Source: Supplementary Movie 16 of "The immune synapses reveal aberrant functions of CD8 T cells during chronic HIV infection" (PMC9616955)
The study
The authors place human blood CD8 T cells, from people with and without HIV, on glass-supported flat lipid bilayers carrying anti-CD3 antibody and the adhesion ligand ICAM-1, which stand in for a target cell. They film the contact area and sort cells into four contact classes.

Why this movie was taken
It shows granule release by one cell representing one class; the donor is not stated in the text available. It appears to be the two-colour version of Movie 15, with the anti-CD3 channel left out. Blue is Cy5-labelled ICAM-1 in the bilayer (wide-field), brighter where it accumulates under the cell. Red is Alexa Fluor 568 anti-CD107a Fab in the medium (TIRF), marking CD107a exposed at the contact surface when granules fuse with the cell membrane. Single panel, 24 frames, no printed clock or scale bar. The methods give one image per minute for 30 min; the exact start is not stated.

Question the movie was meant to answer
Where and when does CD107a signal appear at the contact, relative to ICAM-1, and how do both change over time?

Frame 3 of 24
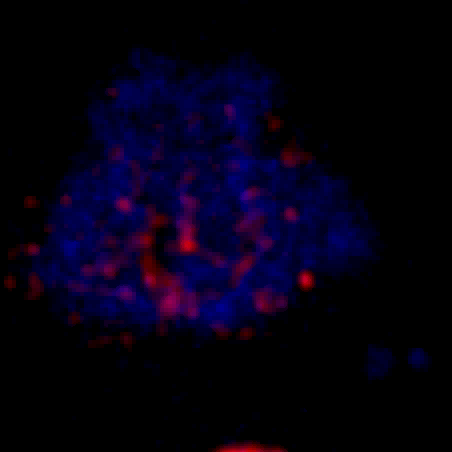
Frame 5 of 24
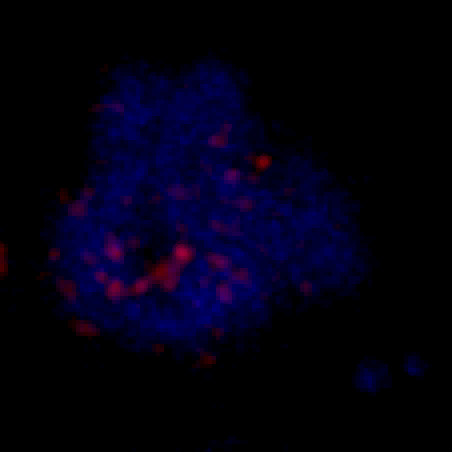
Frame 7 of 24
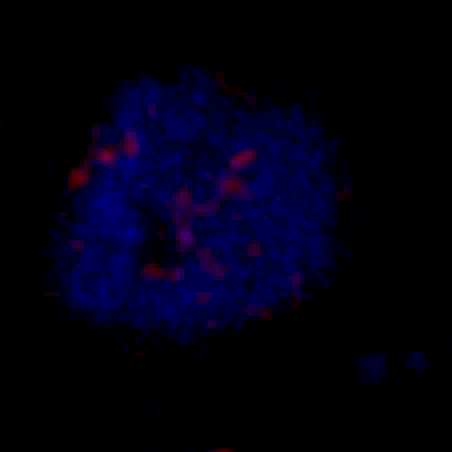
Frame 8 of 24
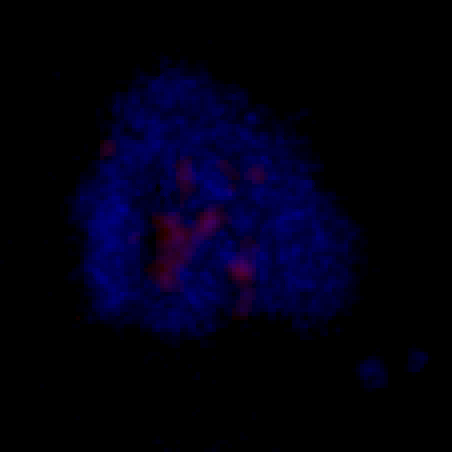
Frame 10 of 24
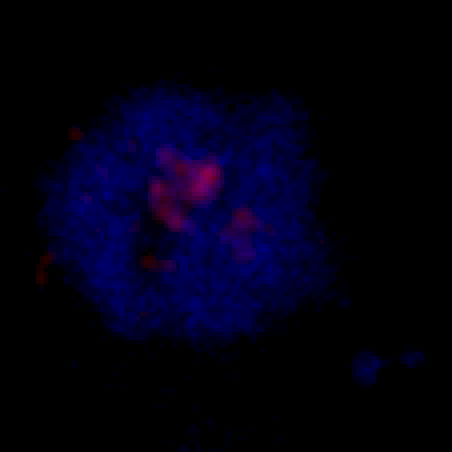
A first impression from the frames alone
Exposed CD107a falls several-fold while the cell keeps producing new deposits, in scatter-then-regroup episodes. Seen: total CD107a peaks at frame 3, halves by frame 5 and later averages about a quarter of the early level. Within that decline, dispersed spots give way to a few interior deposits (9 to 10, 16 to 17, 18 to 20). Known: granule membrane proteins can be retrieved after fusion, and actin flow at synapses moves surface material inward. Inference: this surface may be a fast-turnover compartment, with dispersed fusion followed by clearance of outlying membrane while interior membrane is kept or refilled. If so, one late image of CD107a at such a contact would underestimate how much it released. Bleaching cannot explain the regrouping or the bright late spots, but may add to the decline. Softer images weaken frame 10, but frames 16 and 17 are equally sharp.

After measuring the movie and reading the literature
Granule marker dims, amount uncertain; regrouping unsupported
In the one multifocal killer-cell contact shown (1 of 1 cell), the displayed surface marker of released granules falls about four-fold from its early peak, but clipping of the picture could turn a real dimming of about a quarter into much of that fall, and the apparent regrouping mostly follows image softness and lost faint spots.

The deciding tests for this claim could not be run: there are no unclipped intensities, no bleaching control, no fast imaging and no second multifocal cell with granule signal. Two checks also came out against it.

CD107a reaches the cell surface when granules fuse, where Fab in the medium labels it. In this single multifocal contact the displayed label peaks at frame 3, halves by frame 5 and later sits near a quarter of the peak. Comparing only sharp frames, the fall is 2.65-fold. ICAM-1 is steady and anti-CD3 rises, so the cell has not detached.

The true size of the fall is another matter. The movie is clipped to black. If the hidden floor were 60 grey levels, a real dimming of just 25% would give the late sharp-frame total. The paper's own Fig. 6d, apparently this cell near the end, shows many dispersed CD107a spots that the movie's last frames do not, even when strongly brightened. So much of the 'loss' may be faint spots falling below the display floor. Against this, the edge loses more than the centre, 5.1-fold against 2.1-fold, which uniform dimming with clipping does not reproduce.

None of the three named regrouping episodes holds. The first coincides with a soft image; the second is 19 to 9 spots at a low threshold but 10 and 10 at a slightly higher one; in the third the spots become more numerous. Blurring alone does not predict the next frame well, so some real turnover is likely. Each version of this cell's movie also lacks one image.

Decline is seen in one of three other cells, the focal contact, and not in the mature synapse or kinapse. Those two argue against severe bleaching, but exposure may differ between movies, and the deposit left by the kinapse fluctuates too much to be a firm control. Modest bleaching would suffice for a modest dimming.

The paper states fading for focal contacts, increase for mature ones and dispersion for multifocal ones; its multifocal kymograph is brightest at the start but not quantified. Retrieval of LAMP-1 at cytotoxic synapses is known (review opened). What is seen is a display-level fall in one cell; cause and mechanism are untested. The general caution that a 30-minute CD107a image shows what remains exposed, not total release, is sound but follows from known retrieval, not from this movie.

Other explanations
(1) A true several-fold loss of exposed CD107a by retrieval or shedding with weaker release: about 25%. FOR: displayed fall in sharp frames, edge loss beyond the clipping model, known LAMP-1 retrieval. AGAINST: Fig. 6d; one cell.
(2) Bleaching as the main cause of the dimming: about 15%, and a contributor under any of these. FOR: a 25% dimming is well within what modest bleaching could give, and no control was found. AGAINST: the mature synapse and kinapse gain signal. The left-behind kinapse deposit is a weak control: its peak runs 107, 105, 137, 84, 71, 156, 166, 165, 143 over frames 20-28 and its summed signal 16.4k to 14.8k with a dip to 7.7k; it wanders and free Fab can refresh it.
(3) Focus alone: about 5%. Late sharp frames are dim, which speaks against it.
For the REGROUPING: focus, clipping and faint-spot dropout about 80%; true selective loss or inward movement about 12%; chance placement about 8%. Against focus alone: blurred sharp frames match the next frame poorly (r 0.42-0.67).

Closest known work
PMC9616955 (source, opened): same cell; scatter is reported, fading only for focal contacts. PMC5241346 (review, opened in passages): nearest prior work; describes LAMP-1 exocytosis and internalisation in one stable central cluster of NK synapses on bilayers under TIRF (Liu et al., whose original I did not find) and dynamin/clathrin retrieval of granule membrane in CTLs. Same: exposed LAMP-1 can be taken back. Differs: NK cells and a stable cluster. PMC11655906 and PMC12064871: abstracts or openings only. Left as new: only a possible fading at one multifocal CD8 contact, of unknown true size.

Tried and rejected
Tests the claim needs and that cannot be run here: raw unclipped intensities, fixed-cell bleaching control, second-scale imaging, two-colour Fab pulse, dynamin inhibition, a second multifocal granule movie. Run: saturation (none), ICAM-1 and anti-CD3 stability, sharp-frames-only comparison, edge versus centre, threshold sweep, blur simulation, dimming-plus-clipping simulation, frame matching between Movies 15 and 16. Dropped from my first version: that clipping inflates the fall only modestly; that bleaching is an unlikely cause on the strength of the kinapse deposit. Not used: blue bead sum (noisy, wide-field), single-spot tracking (successive-frame correlation 0.21-0.56). A check returned nothing and was redone as a check. Mask totals for Movie 10 at frames 8-9 and 24-25 are unreliable (raised red background, faint blue).

